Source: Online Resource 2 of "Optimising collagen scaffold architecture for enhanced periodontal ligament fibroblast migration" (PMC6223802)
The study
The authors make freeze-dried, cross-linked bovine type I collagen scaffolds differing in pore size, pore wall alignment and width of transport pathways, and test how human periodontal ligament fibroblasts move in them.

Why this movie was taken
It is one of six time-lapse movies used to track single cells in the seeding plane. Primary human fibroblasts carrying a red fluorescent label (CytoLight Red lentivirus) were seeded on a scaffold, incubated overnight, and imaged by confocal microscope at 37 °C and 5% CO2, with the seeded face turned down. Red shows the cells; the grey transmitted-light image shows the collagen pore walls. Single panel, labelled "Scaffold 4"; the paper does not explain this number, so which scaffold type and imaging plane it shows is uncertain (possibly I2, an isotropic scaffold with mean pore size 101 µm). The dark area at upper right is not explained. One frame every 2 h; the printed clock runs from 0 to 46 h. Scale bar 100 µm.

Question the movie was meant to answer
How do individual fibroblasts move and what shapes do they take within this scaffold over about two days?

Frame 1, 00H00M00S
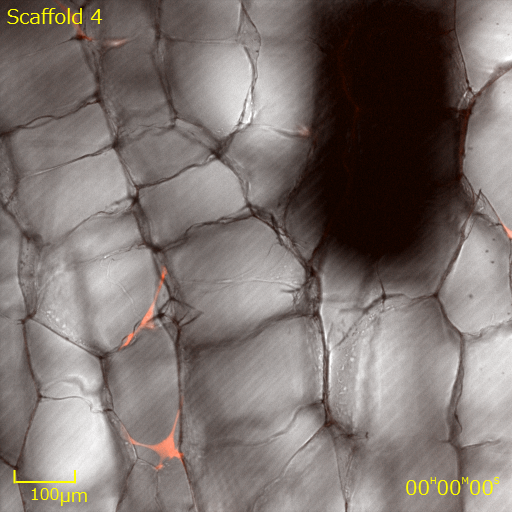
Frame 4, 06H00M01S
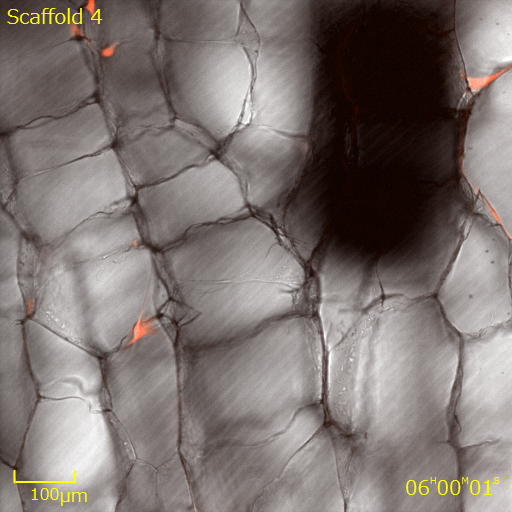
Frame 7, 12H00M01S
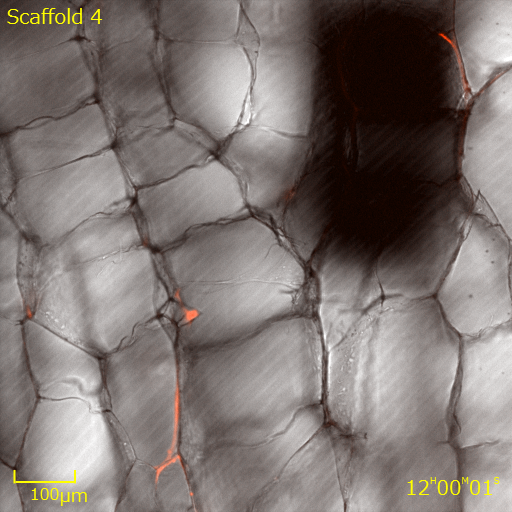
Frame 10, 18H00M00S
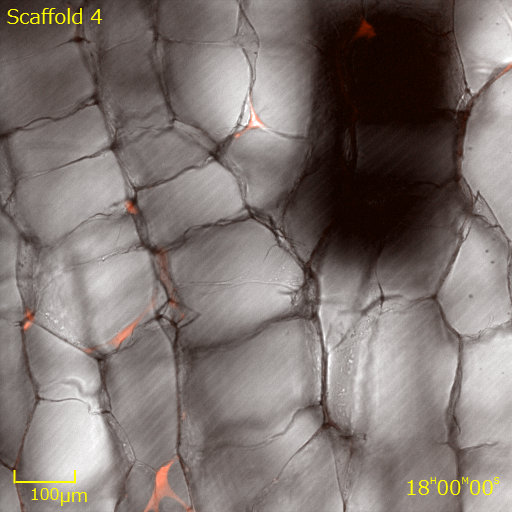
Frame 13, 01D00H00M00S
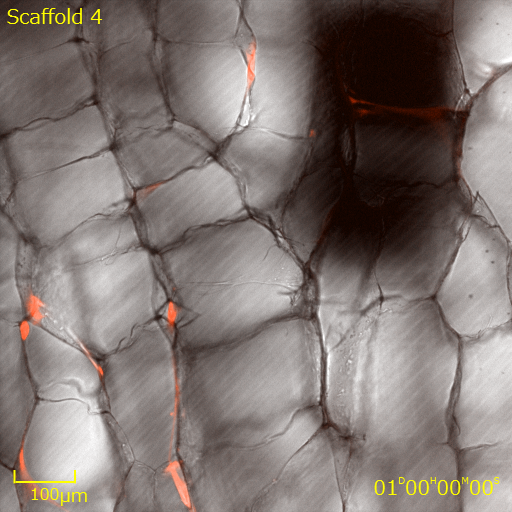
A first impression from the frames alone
The unexplained dark area clears in steps bounded by collagen walls over 46 h. Seen: at 0 h the dark area is almost uniform and hides its inner walls. By about 10-14 h a lighter band appears just below the crossing wall. By 24 h the pore between that wall and the next one down is grey with its walls visible, while a dark patch below shrinks more slowly. At 46 h the pore above the crossing wall is still black, with a sharp edge at that wall. Inference: trapped gas being wetted or dissolving pore by pore would give strong, wall-bounded loss of transmitted light. Labelled cells are in focus inside the black pore from 14 h, so any gas probably lies above or below the imaged plane. Slow wetting would mean that fluid paths open to cells change during the assay, which the notes treat as fixed. Thick or folded collagen should not clear this way.

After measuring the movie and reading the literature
Dark patch in collagen sponge shrinks, possibly trapped gas
A black area in a film of cells crawling through a collagen sponge slowly shrinks over two days; it may be the shadow of leftover gas, since a dark disc in one sister film shrinks and vanishes, but the clearest bubble-like bodies in two other films hardly change.

Freeze-dried collagen sponges are hard to wet fully, and gas left in pores bends transmitted light away, making black shadows (established knowledge). Is this black area such gas, and does it clear pore by pore? The deciding tests, a z-stack in reflection and a degassed scaffold, are not in the data.

The shrinkage is real. Nearly black pixels fall from 9.8% to 3.7% of the field over 46 h, while reference pores stay within one grey level, drift is about 2 pixels and focus outside the area is steady. The pore below the crossing wall brightens until 34 h, the lower patch retreats about 65 um, and the pore above stays black at its centre.

The description needs correcting. Clearing is gradual: in the strongly brightening lower patch no 2-h interval holds more than 15% of the change, whereas the same measure finds steps of 65-95% at 6 of 6 points in Online Resource 1. One wall acts as a boundary; other edges are soft and cross walls. After 34 h part of the band darkens again. Clipping at zero hides the core.

Gas is the best explanation, at about 75%. In 1 of 5 sister movies (Online Resource 1) a dark disc about 200 um wide shrinks after 20 h, rounds up and is gone by 30 h. In 2 of 5 (Online Resources 3 and 6) dark-rimmed bodies with glints look like bubbles. But against the idea of general loss, these barely shrink once brightness is normalised. Online Resource 5 clears with a large focus change; Online Resource 4 has no dark area.

Labelled objects over the dark area are as sharp as elsewhere (13 against 155 detections), so the imaged plane there is probably wet and the obstruction above it (inference). That undercuts the suggestion that paths open up for the filmed cells. Dissolution is not separated from displacement or from collagen moving above the plane; the re-darkening favours some movement.

The paper reports pre-wetting and no degassing; text searches and the track and speed figures show nothing on the dark area. The supplement identifies scaffold I2 in-plane. Trapped bubbles that shrink under cultured cells, possibly by dissolution, are described on patterned surfaces, and bubbles in scaffold pores are a stated hazard. Only the setting is new. It is a technical caution, with no effect on cell behaviour shown.

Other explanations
1. Lamp, focus or plate drift (<3% for the main movie): reference 148-149, drift about 2 px, focus proxy stable. Still a serious confound in Online Resource 5 (focus proxy 147 -> 933).
2. Thick, folded or moving collagen, or debris, above the plane (about 20%): explains a soft shadow without a bright centre, and the late partial reversal. Against: wall shifts next to the dark area match the far field, though only in the imaged plane; it fits poorly with the disc in Online Resource 1 that rounds up and vanishes within about 8 h.
3. Cells or matrix clearing the area (<2%): brightening starts in the first frames with few cells there.
4. Display clipping alone (<2%): hides the core and exaggerates edges, but cannot make 34 h of local brightening.
5. Gas displaced by settling, draining or coalescence rather than dissolving (about 30%, within the gas reading): fits the re-darkening and the last-frame jump at the top edge; not separated here.

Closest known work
Nearest: PMC12017620 (opened in passages): bubbles >100 um trapped under cells on superhydrophobic surfaces change size or disappear during culture; shrinkage at 4 h may be due to dissolution; no cells adhere where large bubbles sit. Same: trapped gas shrinking under cell culture. Differs: flat or patterned surface, hours not days, no collagen sponge. 
PMC8990132 (opened in passages): states, citing others, that bubbles entrapped in microporous scaffolds disrupt cell growth and migration. Same: gas in scaffold pores as a confound. Differs: perfused polymer scaffold, no time-lapse of shrinkage in passages read.
PMC8424391 (opened in passages): slurry is vacuum degassed before freeze-drying; no passage found on air trapped on wetting.
PMC9802157 and PMC7650622 (not opened, abstracts only): cavitation in soft porous material; bubbles in perfused live imaging.
Left as new: only the setting, a static freeze-dried collagen sponge filmed for 46 h.

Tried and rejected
Lamp, focus and drift rejected for the main movie. Stepwise clearing rejected, with Online Resource 1 as the positive control for a step. Wall movement beside the shrinking area: near and far shifts do not differ clearly in either movie. Shrinkage in Online Resources 3 and 6, first suggested by fixed thresholds, was withdrawn after brightness normalisation: Online Resource 6 changes by under 6% at thresholds 20-50%; Online Resource 3's lower body gives changes of opposite sign by threshold, with a reference that itself rises 63 -> 105. Same normalised test finds the vanishing disc in Online Resource 1 (24,402 -> 0 um2 at 20%), so it can detect loss. No dissolution law was fitted in Online Resource 1: the disc is cut by the frame edge until about 24 h and only four to five points remain.

